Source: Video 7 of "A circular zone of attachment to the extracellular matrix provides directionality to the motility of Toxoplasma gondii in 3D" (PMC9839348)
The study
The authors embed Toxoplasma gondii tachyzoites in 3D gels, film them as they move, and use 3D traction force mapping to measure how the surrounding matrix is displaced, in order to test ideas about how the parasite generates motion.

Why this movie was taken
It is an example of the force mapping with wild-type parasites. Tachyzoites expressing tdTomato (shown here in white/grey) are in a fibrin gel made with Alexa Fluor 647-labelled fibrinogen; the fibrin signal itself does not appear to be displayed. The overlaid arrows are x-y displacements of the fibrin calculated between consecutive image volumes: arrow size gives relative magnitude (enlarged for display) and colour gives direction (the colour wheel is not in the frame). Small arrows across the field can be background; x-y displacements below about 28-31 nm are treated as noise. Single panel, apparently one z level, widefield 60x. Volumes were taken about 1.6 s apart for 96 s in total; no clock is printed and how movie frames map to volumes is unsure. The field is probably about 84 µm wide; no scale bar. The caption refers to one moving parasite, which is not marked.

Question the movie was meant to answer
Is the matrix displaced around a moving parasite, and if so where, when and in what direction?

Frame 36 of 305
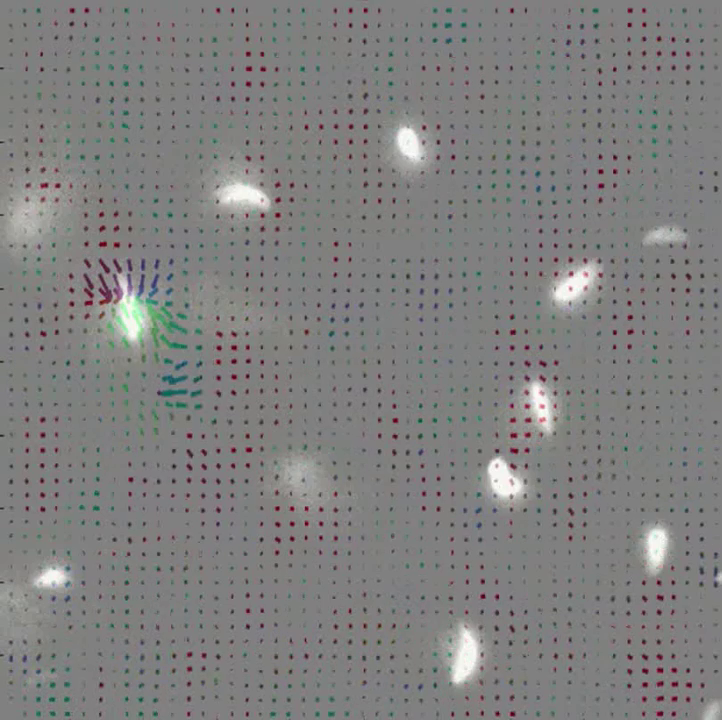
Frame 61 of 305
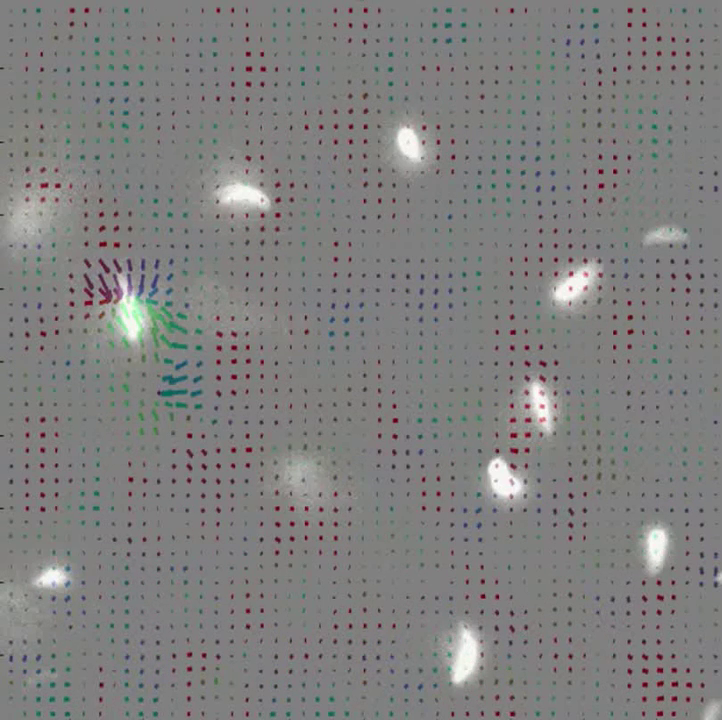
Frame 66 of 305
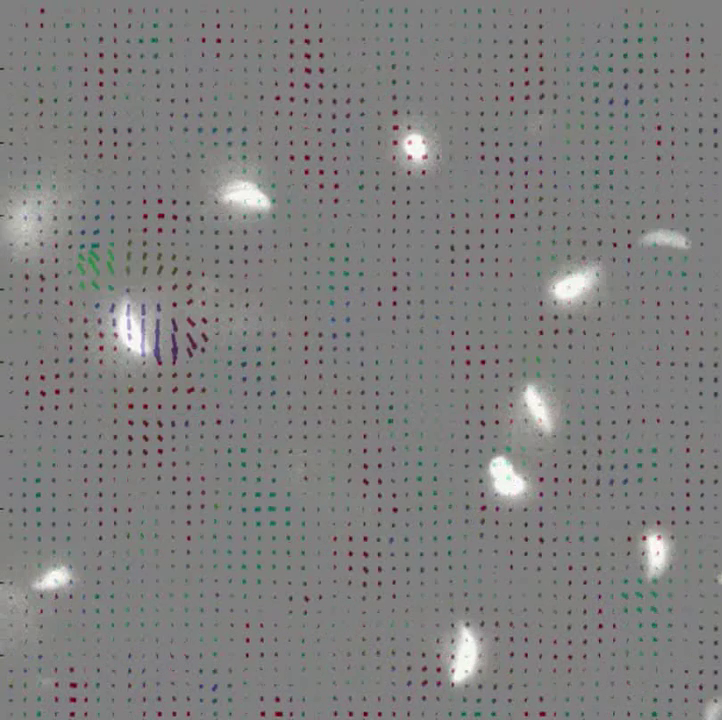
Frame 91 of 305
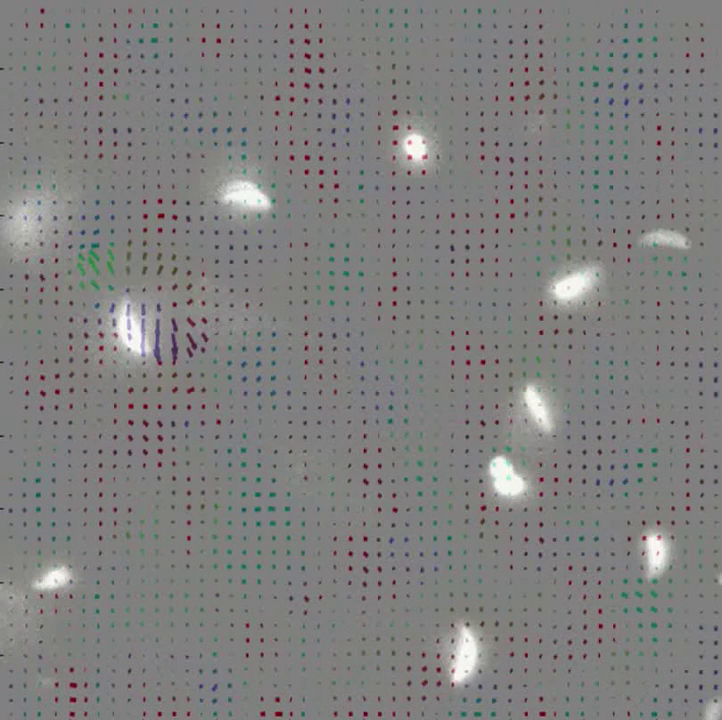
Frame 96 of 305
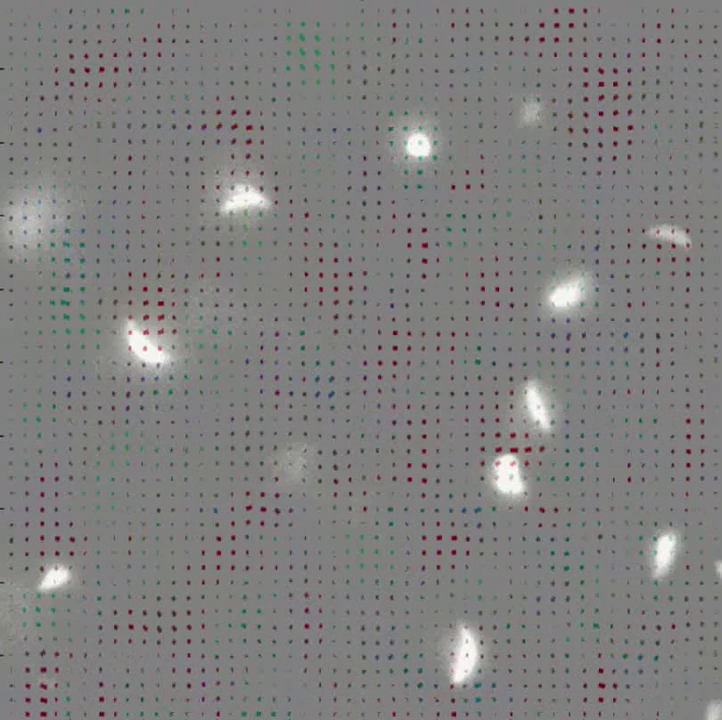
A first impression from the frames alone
A mesh site tugged from a distance during the first pull later becomes the glider's main pulling site. Seen: at frame 36 an arc of displaced fibrin runs from the glider to a compact patch moving sideways, roughly 10 µm ahead of the convergence centre and to one side of the cell's heading. The cell later turns toward that side. By eye, the long inward pull at 219 and the outward fan at 255 centre within about 1-2 µm of that same patch. The notes treated the patch only as possible fibre coupling. Inference: the parasite may pull on a fibre or junction ahead, turn along it, and grip there later, so mesh architecture could steer the path and set where grips form. Chance overlap on a fairly smooth path is the main alternative, and this is a single case.

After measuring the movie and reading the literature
Distant gel tug lies on parasite's later path
In one filmed Toxoplasma parasite, a spot of fibrin gel about 12 micrometres from where the parasite was pulling also shifted sideways, and the parasite later moved over that spot and pulled near it; with one such event, and similar far-off spots both ahead of and behind a second parasite, chance overlap explains it as well as steering by the mesh.

The claim that the mesh steers this parasite rests on one event in one cell, and its two deciding tests cannot be run: this movie does not display the fibrin, and there are too few long tracks to ask whether distant patches predict later grips.

What is seen holds up. A gliding tachyzoite pulls fibrin toward a ring on its body. In the second of ten displacement maps, eight neighbouring grid points 12 µm from the pull centre shift left, with a local mean of 14.6 px against a background maximum of 6.9 px. The authors' projection shows vectors at the same place. The cell then turns toward that side and crosses the patch. Two later inward pulls centre about 2.5 µm from it and one outward release 1.3 µm from it. Grid points are 1.73 µm apart and the first correlation window about 7 µm wide, so closer agreement means little.

Whether the patch caused the turn is untested. At the resolution of the map, random forward positions match a later centre 20-27% of the time within cones of 45-60 degrees. An offset from the path as small as that seen is rarer, about 2-4%, and counts for steering, but the patch was chosen after the path was known. The other two forward peaks in this movie do no better than chance (P 0.23-0.47 for cones of 35-60 degrees).

Strong distant patches also occur around the parasite in Video 8: eleven peaks where background predicts none, seven ahead, three behind and one to the side, up to 32 µm away. Those behind cannot foretell a grip. None of the seven ahead was reached, though that cell moved only about 5 µm. In Video 7 itself the case for abundant patches is weaker: of eleven weak peaks about five are expected from background, and the only strong forward one is the patch in question.

I favour uneven transmission of the pull through a sparse fibre network, as models predict (PMC9280074), plus a cell that was already entering that sector and that renews attachment about once per body length (source). Against a straight tow, the patch moves about 57 degrees off the line to the cell. Smearing by the displacement calculation remains possible, since the patch shows no measurable recoil.

The source plots the patch without comment, and its figure series ends before the cell arrives. Its knockout maps report no signal above background. What remains new is a single unreported overlap, worth testing against the raw fibrin images.

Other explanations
1. Mesh steering: parasite pulls a junction ahead, turns along it, grips there (about 10%). For: 1 of 1 strong forward patch in Video 7 on the later path; turn toward its side; exact-offset P about 0.02-0.04. Against: one event; patch motion is about 57 deg off the line to the cell; tachyzoite paths are irregular corkscrews without any proposed cue (PMC3906025 abstract); 0 of 7 in Video 8 (weak). Untested: fibre image.

2. Correlation smearing or a mismatch in the displacement calculation (about 10%). For: about 7 µm initial window; neighbouring nodes share data; no measurable recoil. Against: twice the background maximum; the source's projection through the volume shows vectors at the same place, though from the same calculation.

3. A loosely tethered region that both moves remotely and deforms easily when the cell arrives, without steering (about 5%). Untested for the same reason.

4. Another parasite pulling at the patch: none visible there in map 2; one outside the shown plane is not fully excluded. Very unlikely.

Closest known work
Nearest: PMC9839348 (source; opened). Same data, reports inward pulls and fixed attachment zones and plots the patch. Left over: the overlap between that patch and later pulls, n=1.
PMC9280074 (opened, passages): model of a contracting cell in disordered fibre networks; dilute networks carry force along a few long directional chains. Same: uneven distant transmission. Differs: theory, no parasite, no later path.
PMC8956187 (opened, passages): single HT-1080 cells align collagen and this promotes their persistence. Same: pulling on the matrix guides later migration. Differs: hours and fibre remodelling, not seconds of gliding.
PMC5668372 (search opening only): platelets pull and kink fibrin fibres; no migration.
PMC3906025 (search opening only): tachyzoites follow irregular corkscrew paths in Matrigel.
PMC8033522 (search opening only): ookinetes adapt path to gel elasticity, a bulk property.

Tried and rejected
Recoil at the patch: not above background. Straight tow toward the cell: cosine 0.55. Forward patches later reached in Video 8: 0 of 7 strong, but too little movement. My first count of 11 distant peaks in Video 7 as evidence that patches are common: cut back, since 5.1 are expected from background. Randomising the bearings of all 3 Video 7 forward peaks: 2 of 3 within 2.5 µm, P 0.19-0.35 for cones of 35-60 deg; without the reader's patch P is 0.23-0.47. Convergence fits in maps 5, 7 and 10 were unreliable and unused. The three later centres come from one cell and are not independent.

